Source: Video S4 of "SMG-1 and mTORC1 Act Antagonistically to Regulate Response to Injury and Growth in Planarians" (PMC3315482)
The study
The authors use RNA interference (RNAi) to reduce the planarian genes smg-1, tor, raptor and others in the flatworm Schmidtea mediterranea (asexual strain). They cut the animals in front of and behind the pharynx, keep the trunk pieces, and follow stem cell division, regeneration and growth.

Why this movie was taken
It is the control for a companion movie of tor RNAi trunks (Video S5). Control animals in this study receive double-stranded RNA for gfp, a sequence absent from the planarian genome. The trunks are filmed alive with food 7 days after amputation. No fluorescent marker is described; the colours do not report any molecule. There is a single panel, and the magnification differs between the first and last frames. The food in this clip is not named (the colony is fed veal liver). Frame interval, duration and scale are not given.

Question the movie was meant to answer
How do control trunks at 7 days of regeneration move and behave when food is present?

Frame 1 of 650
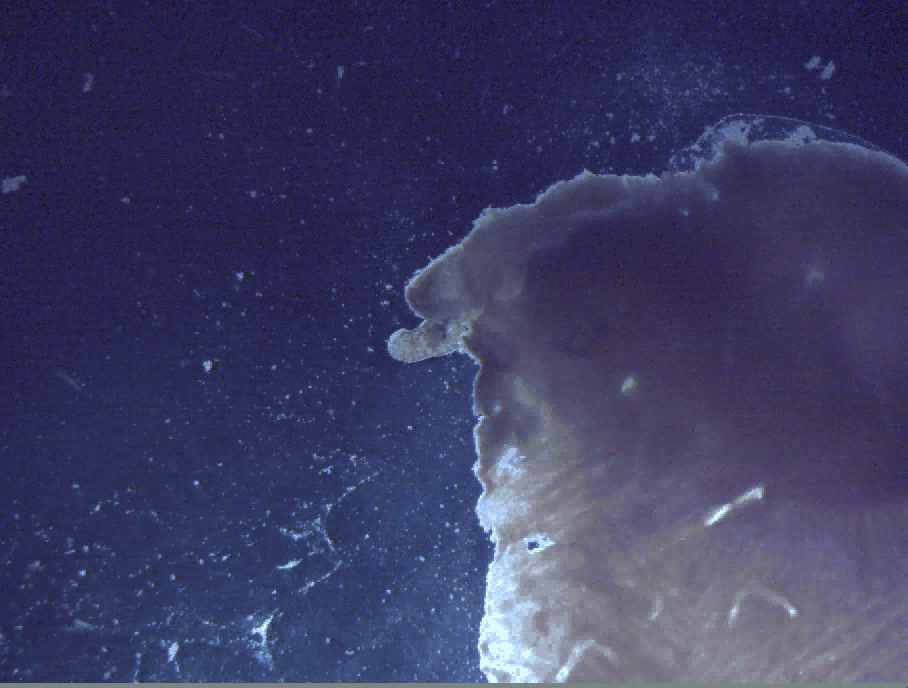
A planarian trunk at seven days after amputation is a small flatworm rebuilding what it lost at both cut ends. Work on planarians shows that neoblasts, the dividing stem cells, supply blastemas that form a new head with brain and eyes in front and a new tail behind, while the old tissue is remodelled. This trunk was cut around the pharynx, so it should have kept its feeding tube. To feed, it must sense dissolved cues, glide on ventral cilia with muscle steering the body, then push the pharynx out of the ventral mouth and suck in tissue. The gfp double-stranded RNA has no planarian target, so the animal shows how far normal regeneration has restored this behaviour, as the baseline for tor RNAi.

At the start, the large ragged mass with fibrous streaks and pale strands is most likely the food, probably liver, shedding particles into the water. The small, smooth-edged, grainy lobe projecting from a notch in its margin is probably a trunk, partly hidden against or under the food. A loose flap of food could look similar; independent movement would settle it. No eyes, blastema or extended pharynx can be identified, so neither feeding nor the extent of regeneration can yet be judged.

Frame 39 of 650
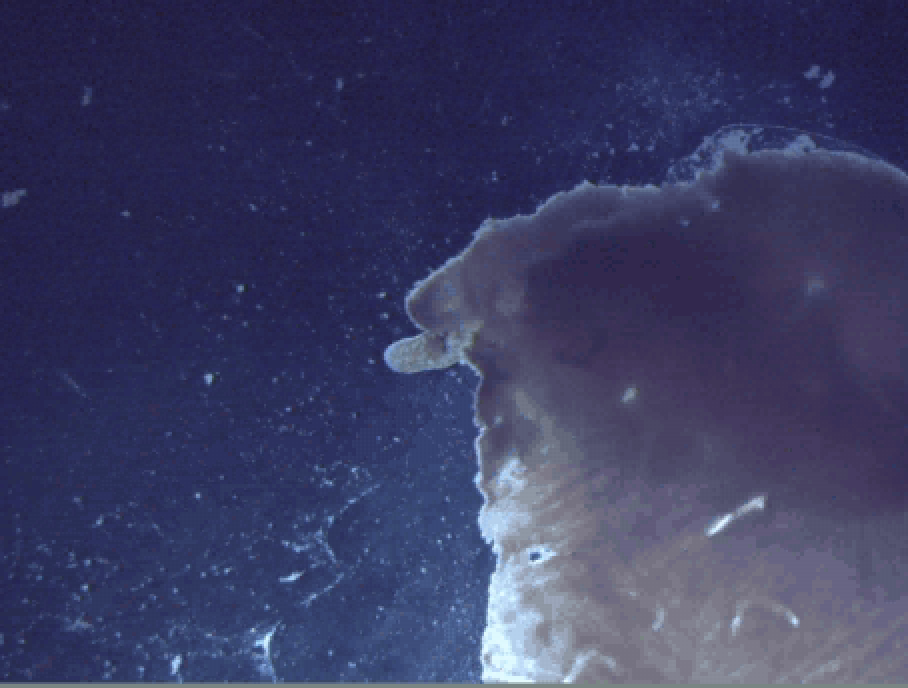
The lobe at the food's edge is probably a living trunk that is staying in place and reshaping its free end. It begins with a knobbed tip and a shallow waist, fills out into a blunter, smoother shape, then becomes a slightly longer finger. The neighbouring food margin keeps its outline, and the whole scene shifts together, so drift of the dish or camera does not explain the change in form. This strengthens the reading of a worm over a loose flap of food, although the movement is small.

Planarians glide on ventral cilia with little change in shape, while the circular, longitudinal and diagonal fibres of the body wall narrow, shorten or bend them. Reshaping with almost no travel therefore points to muscle, probably small adjustments by an animal held at the food. That would fit feeding, but the pharynx is not visible, and the worm could simply be resting there. Without eyes in view, the exposed end could be head or tail.

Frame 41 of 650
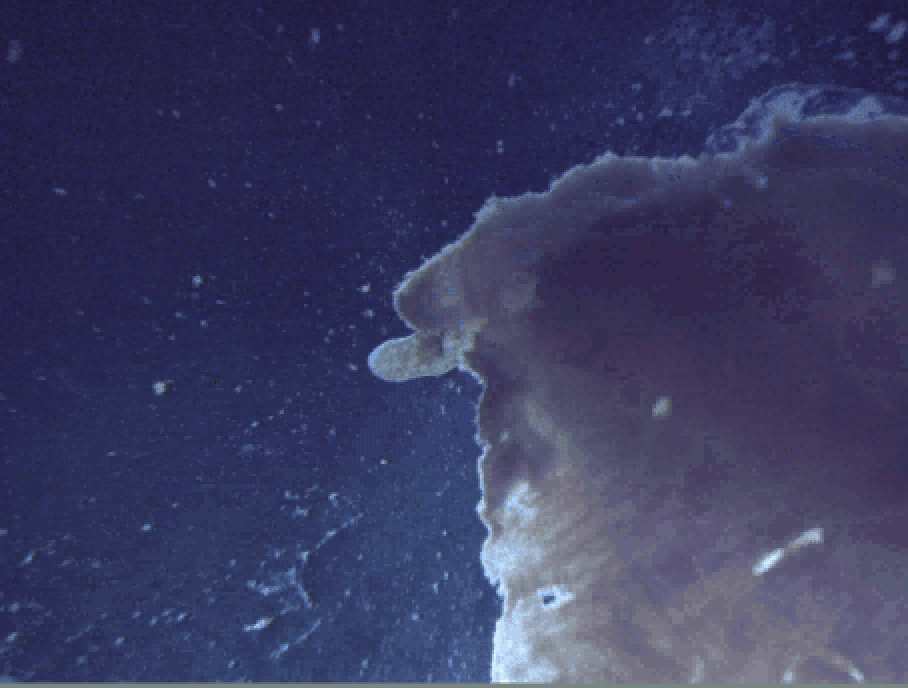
The trunk shows no clear new behaviour over these two frames. The camera zooms in, and the free lobe enlarges by about as much as the distances between the food's landmarks and the surrounding particles, roughly a fifth, so its apparent lengthening is not evidence of stretching or crawling. The magnification had held steady until now, so the slight lengthening noted just before was a real change of form and still points to muscle.

The animal, if that is what the lobe is, keeps its base at the notch in the food and its rounded end free in the water. Staying put for so short an interval fits a planarian held at food while its pharynx works underneath, but also one simply resting. The closer view still resolves no eyes, pale blastema or pharynx, so neither head regeneration nor feeding can be judged yet.

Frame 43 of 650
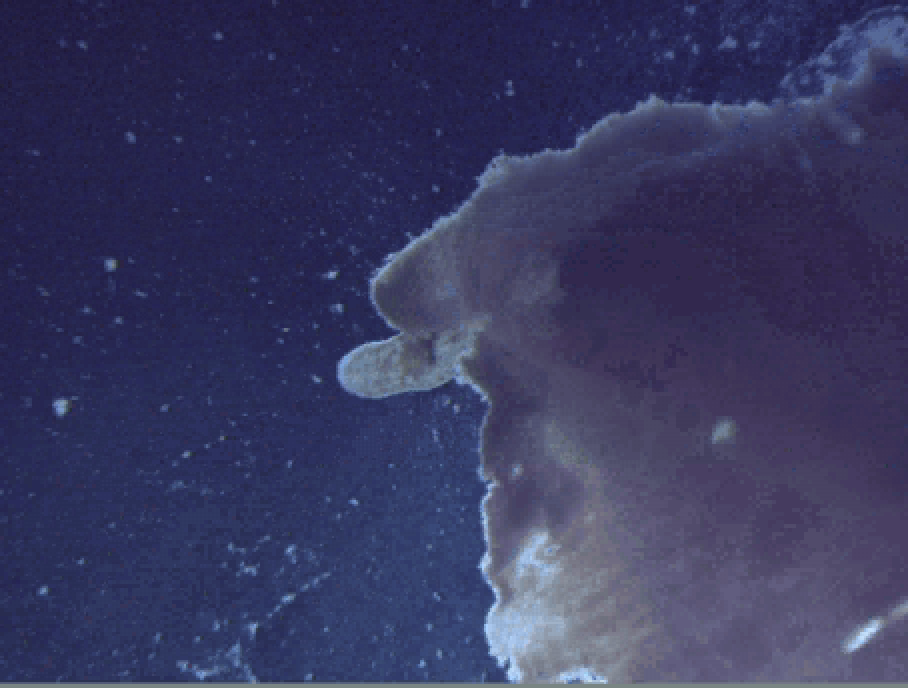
The trunk shows no clear change of posture or position over these two frames. The camera is still zooming in, and the exposed lobe grows in length and width by nearly the same factor as the spacing between bumps on the food's edge, so there is no sign that body-wall muscle stretched it or that cilia carried it forward. Its blunt, rounded end still lies free in the water while its base stays in the notch.

The closer view shows the grainy tissue continuing a little way past the notch, beside a dark patch that was already there. That fits a body partly covered by the food, although the patch could be a fold, a shadow or pigment, and cannot be taken for a pharynx or an eye. A planarian held at food by its feeding tube could keep this still, but so could a resting one, so feeding remains a guess.

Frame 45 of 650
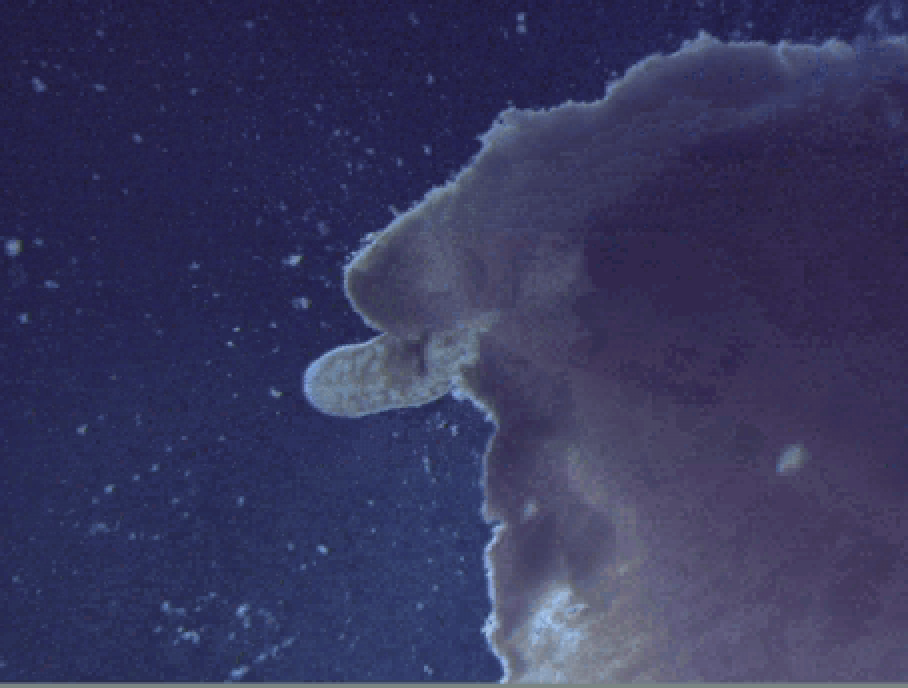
The trunk again holds its posture and place at the food. The zoom continues, and the exposed lobe grows in length and width by about a quarter, the same factor as the distances between landmarks on the food, so neither muscle stretching nor ciliary gliding is needed to explain the change.

The closer view shows mottled tissue in the lobe that continues past the notch as a tapering strip, unlike the smoother, streaked food around it. This supports a separate body partly covered by the food. In planarians, pigment and the branched gut both give the body a mottled look, and either could contribute here. The dark, slit-like patch keeps its position within this tissue and does not open, close or travel, so it is probably a fold or shadow and gives no sign of pharynx pumping. Eyes and blastemas remain unresolved, so the trunk could be feeding or merely resting.

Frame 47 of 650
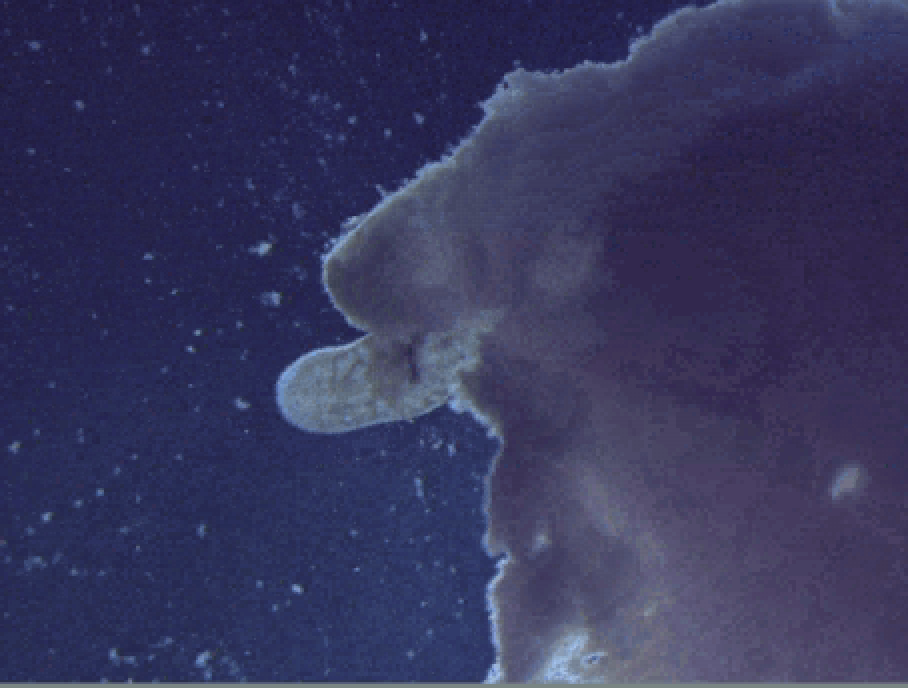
The trunk still holds its place and posture at the food. Its free end enlarges by roughly a fifth in both length and width, matching the spacing of bumps on the food's margin, so this is the continuing zoom. There is no sign that body-wall muscle stretched the animal or that ventral cilia carried it forward.

The dark slit looks narrower and sharper but keeps its place in the mottled tissue. The tissue beside it toward the free end is dimmer, as it was before, perhaps because food overlaps or shades the body there. None of this shows a pharynx opening or pumping.

A thin pale rim outlines the free end, but the food has one too, so it is probably an edge effect and not unpigmented blastema. No eyes are resolved, so this end could still be head or tail. Such stillness fits a planarian feeding with its pharynx hidden, or one simply resting.

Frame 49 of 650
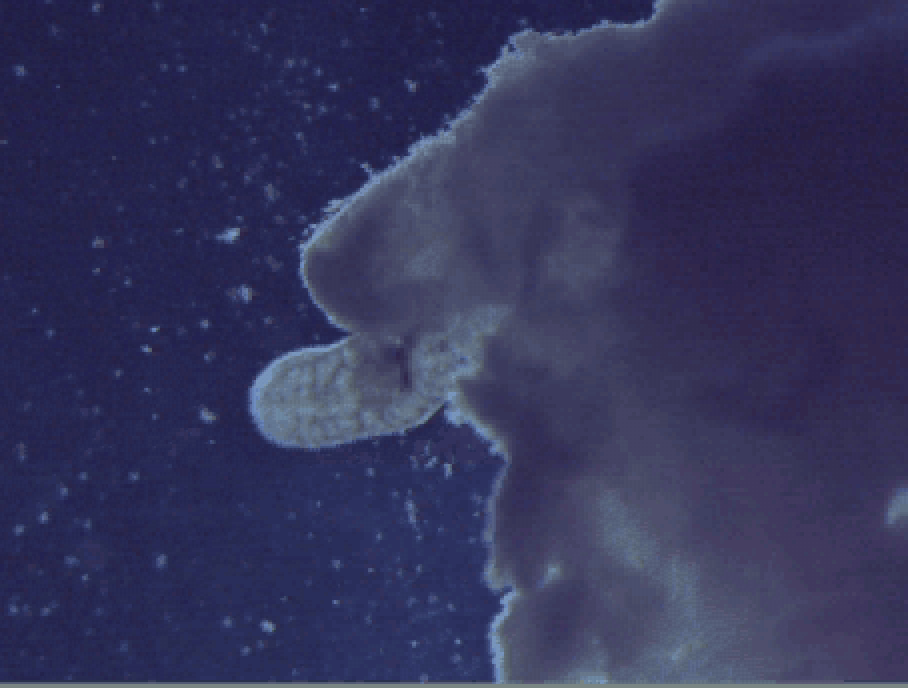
The trunk still holds its place and posture at the food. Its free end grows by about 15% in length and width, as does the spacing of bumps on the food's margin, so the zoom accounts for the change without muscle stretching or ciliary gliding.

The closer view resolves the mottling as pale patches separated by a network of darker lines, running through the free end and, less clearly, into the covered part. This strengthens the reading of one continuous animal. Such a pattern could come from gut branches lying between other tissue, or from pigment in the body wall.

Small dark spots lie in the tissue beyond the slit, but they lack the clear pale surround of planarian eyes and could be pigment or gaps in the mottling. The slit has not moved within the body. Head and tail remain undecided, and feeding is still only a possibility.

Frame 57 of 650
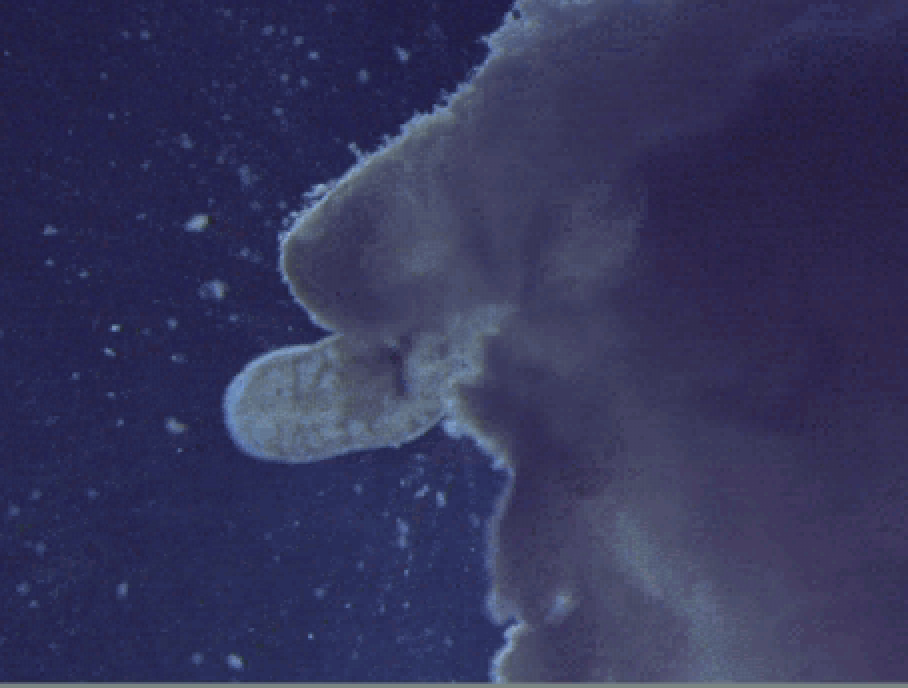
The trunk keeps both its place at the food and its shape. The food's landmarks and the drifting particles spread apart by about 12%, and the free end lengthens and widens by nearly the same factor, so the last part of the zoom accounts for the whole change. Neither body-wall contraction nor ciliary gliding is needed to explain it.

The dark lines in the mottling stay in place in the body but become a little softer. That fits a slight change of focus better than movement of gut branches, because the body around them has not changed form. The pale rim is still present around the tip; thin, unpigmented tissue there is possible, but so is an edge effect. The slit stays fixed in the tissue. With no eyes or pharynx visible, head, tail and feeding remain undecided.

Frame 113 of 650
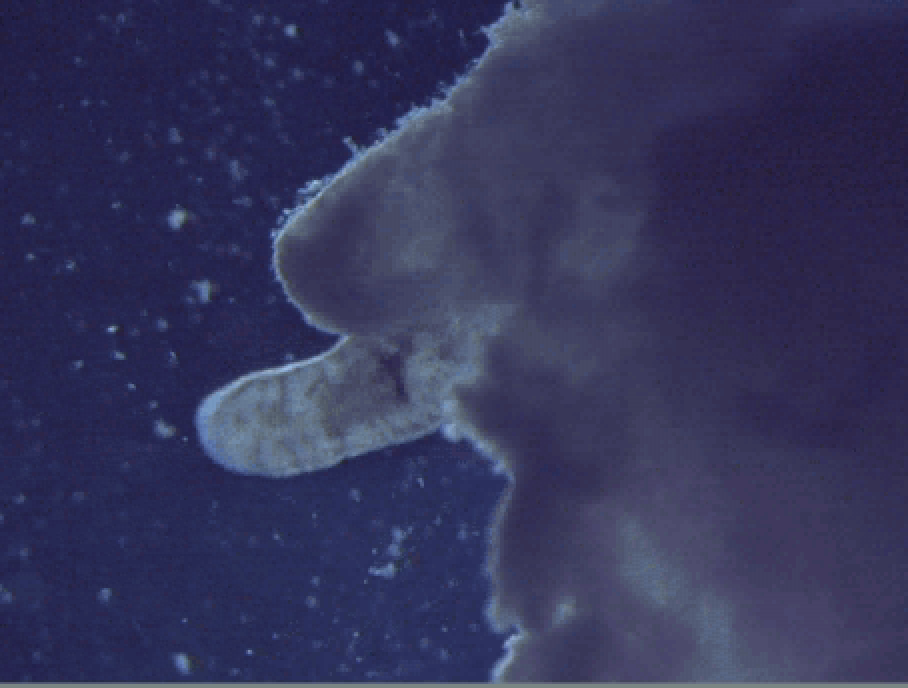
The trunk is now clearly working its body-wall muscle while its base stays put at the food. Magnification is nearly steady, so these changes are real: the free end first shortens and broadens by several per cent, then narrows, swells again with a dent along the side facing the food's projecting bump, and finally slims, reaches farther into the water and swings away from that bump. Food and nearby particles do not share these changes, which makes a loose flap unlikely.

In planarians, longitudinal fibres shorten the body, circular ones lengthen it, and stronger contraction along one side bends it; such antagonism probably drives the cycle here. The dark cross-lines are distinct while the end is broad and blur as it extends, perhaps because gut branches or wrinkles crowd and spread.

The slit barely moves beside the notch, so this is not gliding. An anchored base fits feeding through a hidden pharynx, but also exploratory stretching. No eyes are resolved, so head and tail stay undecided.

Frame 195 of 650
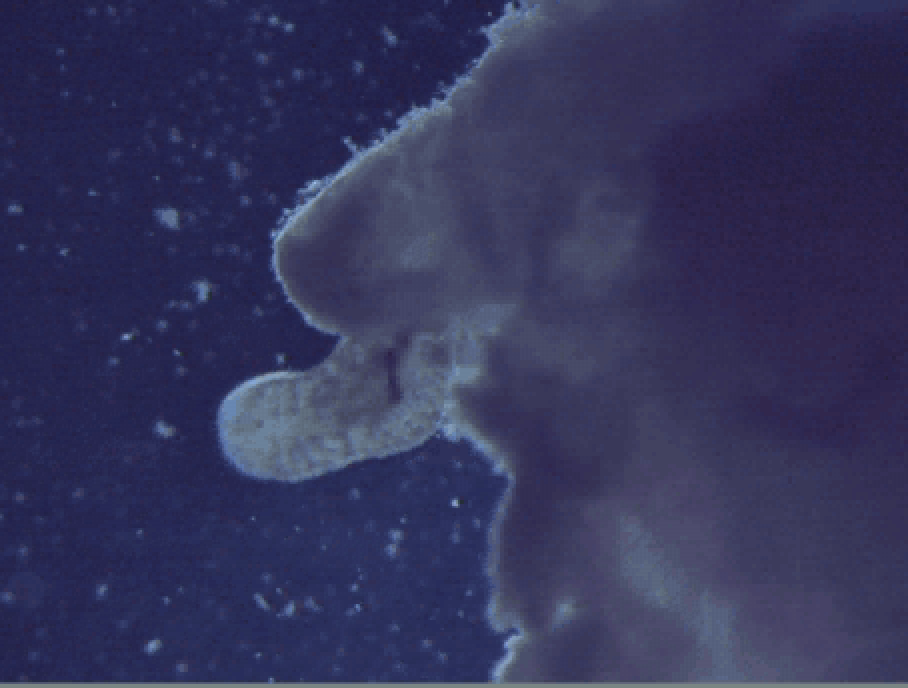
The trunk repeats its muscle cycle while still anchored at the food. Its free end first stays extended, then draws back and swells into a rounded knob, with a waist indenting the side nearest the food's projecting bump. It partly slims and reaches out again before ending somewhat shorter than it began. Longitudinal fibres probably drive the shortening, while circular fibres may pinch the waist and help re-extend the tip.

The slit stays beside the notch but becomes straighter and sharper, perhaps a fold tightening as the body bends; no rhythmic opening suggests pharynx pumping. The dark cross-lines give way to finer mottling although the end is now broad, which weakens my earlier link between broadening and distinct lines.

A particle clump beneath the animal drifts steadily away from the food while others stay put. Ciliary currents could carry it, but so could ordinary water flow. Anchored, repeated movement fits feeding without proving it, and no eyes are resolved.

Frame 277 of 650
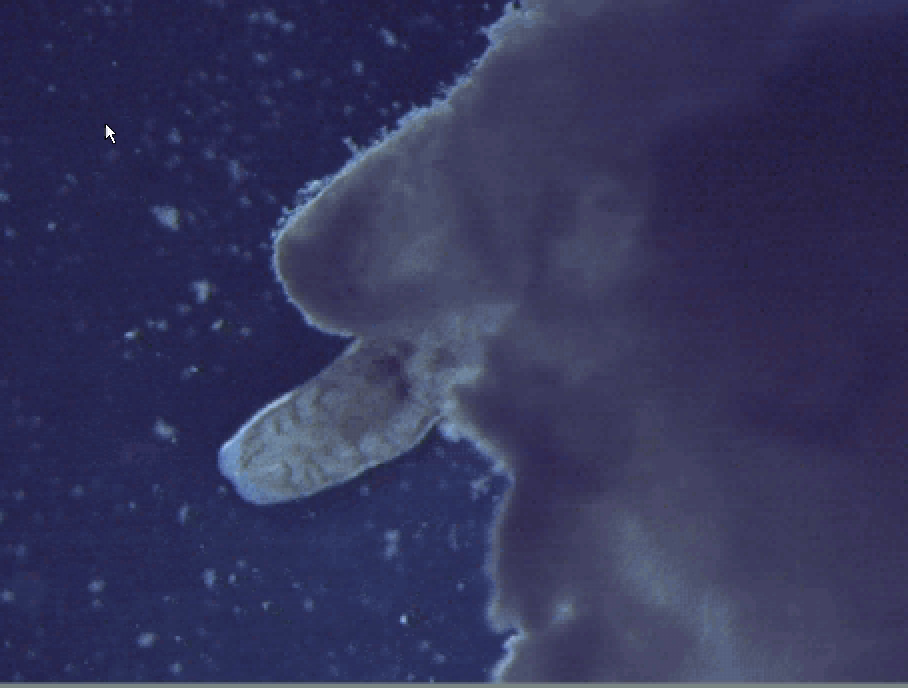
The trunk is now sweeping its free end from side to side about an anchored base, which calls for longitudinal muscle shortening along one flank and then the other. The end first draws back by about 15% and goes square, with a dent in its tip, then swings toward the food's projecting bump as a stubby, dented knob. It swings away again, stays broad for a while, and finally turns farther from the bump and slims, probably as circular fibres squeeze it. The tip dents again during this last turn, suggesting that muscle can pull in small regions separately.

The slit spreads into a vague dark patch as posture changes, supporting a fold or shadow over an organ.

Dark branching lines stand out while the end is slim, further evidence against linking them to broadening. A pale cap beyond them persists through several poses; unpigmented blastema is more plausible, though edge glare remains possible. Without eyes or a pharynx, this could be feeding or exploratory movement.

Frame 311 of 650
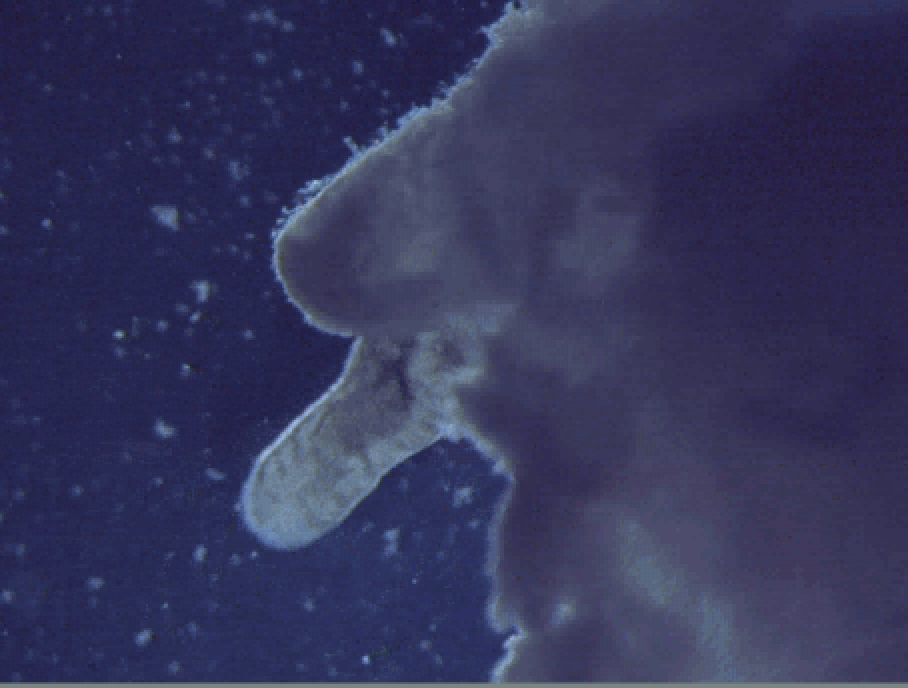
The trunk keeps bending its free end away from the food's projecting bump, toward the food margin on its other side, while its base holds in the notch. It turns by roughly 15 degrees, quickly at first, then nearly pauses before moving a little more. Its length hardly changes, so longitudinal fibres along the inner flank are probably shortening while those on the outer flank relax.

The dented tip rounds out early in the swing, as expected if local muscle relaxes, and a shallow waist forms behind it, perhaps from circular fibres. The slit sharpens again beside the notch, supporting a posture-dependent fold. The pale cap thins and blends into the tip as its dark lines fade, so unpigmented blastema is less certain; flattening or tilting could explain this too. Anchored bending fits feeding, but no eyes or pharynx are visible.

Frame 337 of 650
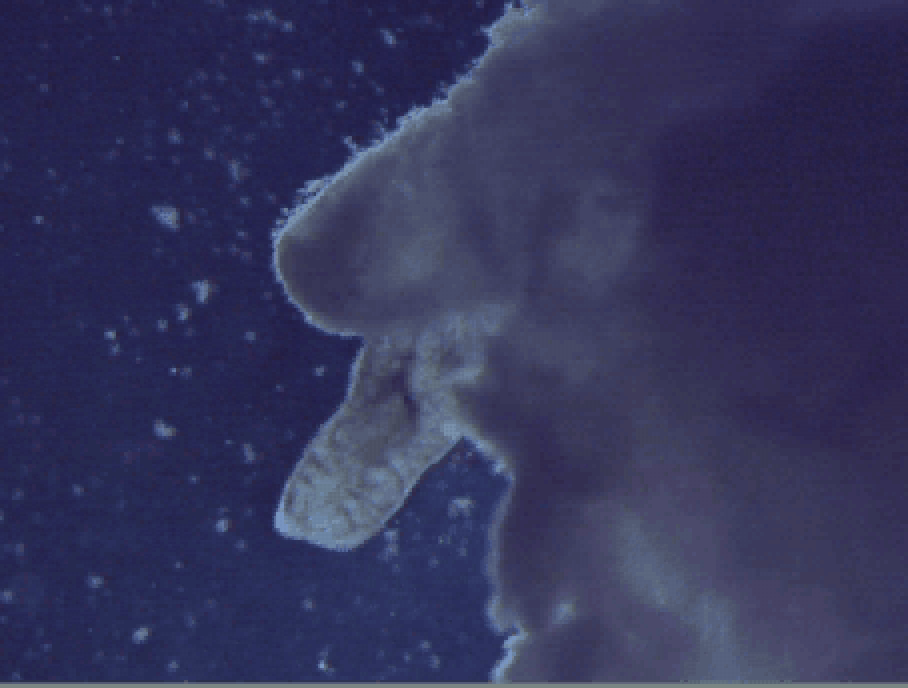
The trunk bends its free end farther toward the food margin opposite the bump, then pulls the tip back, with its base still held in the notch. Posture hardly changes at first. In the later part of the interval the end swings by roughly 10–15 degrees and shortens by about an eighth, as its rounded tip becomes blunt and squared, with a corner on the side nearer the bump. Longitudinal fibres probably shorten unevenly across the tip, while stronger pull along the inner flank keeps the body bent.

The dark branching lines return as the tip squares off. They also stood out when the tip was dented and faded when it rounded, so they follow tip contraction better than body width. Crowded gut branches or body-wall wrinkles could explain this. They now run almost to the end without a clear pale cap beyond them, which weakens the blastema reading for this tip. No eyes or pharynx are visible, so feeding remains unproven.

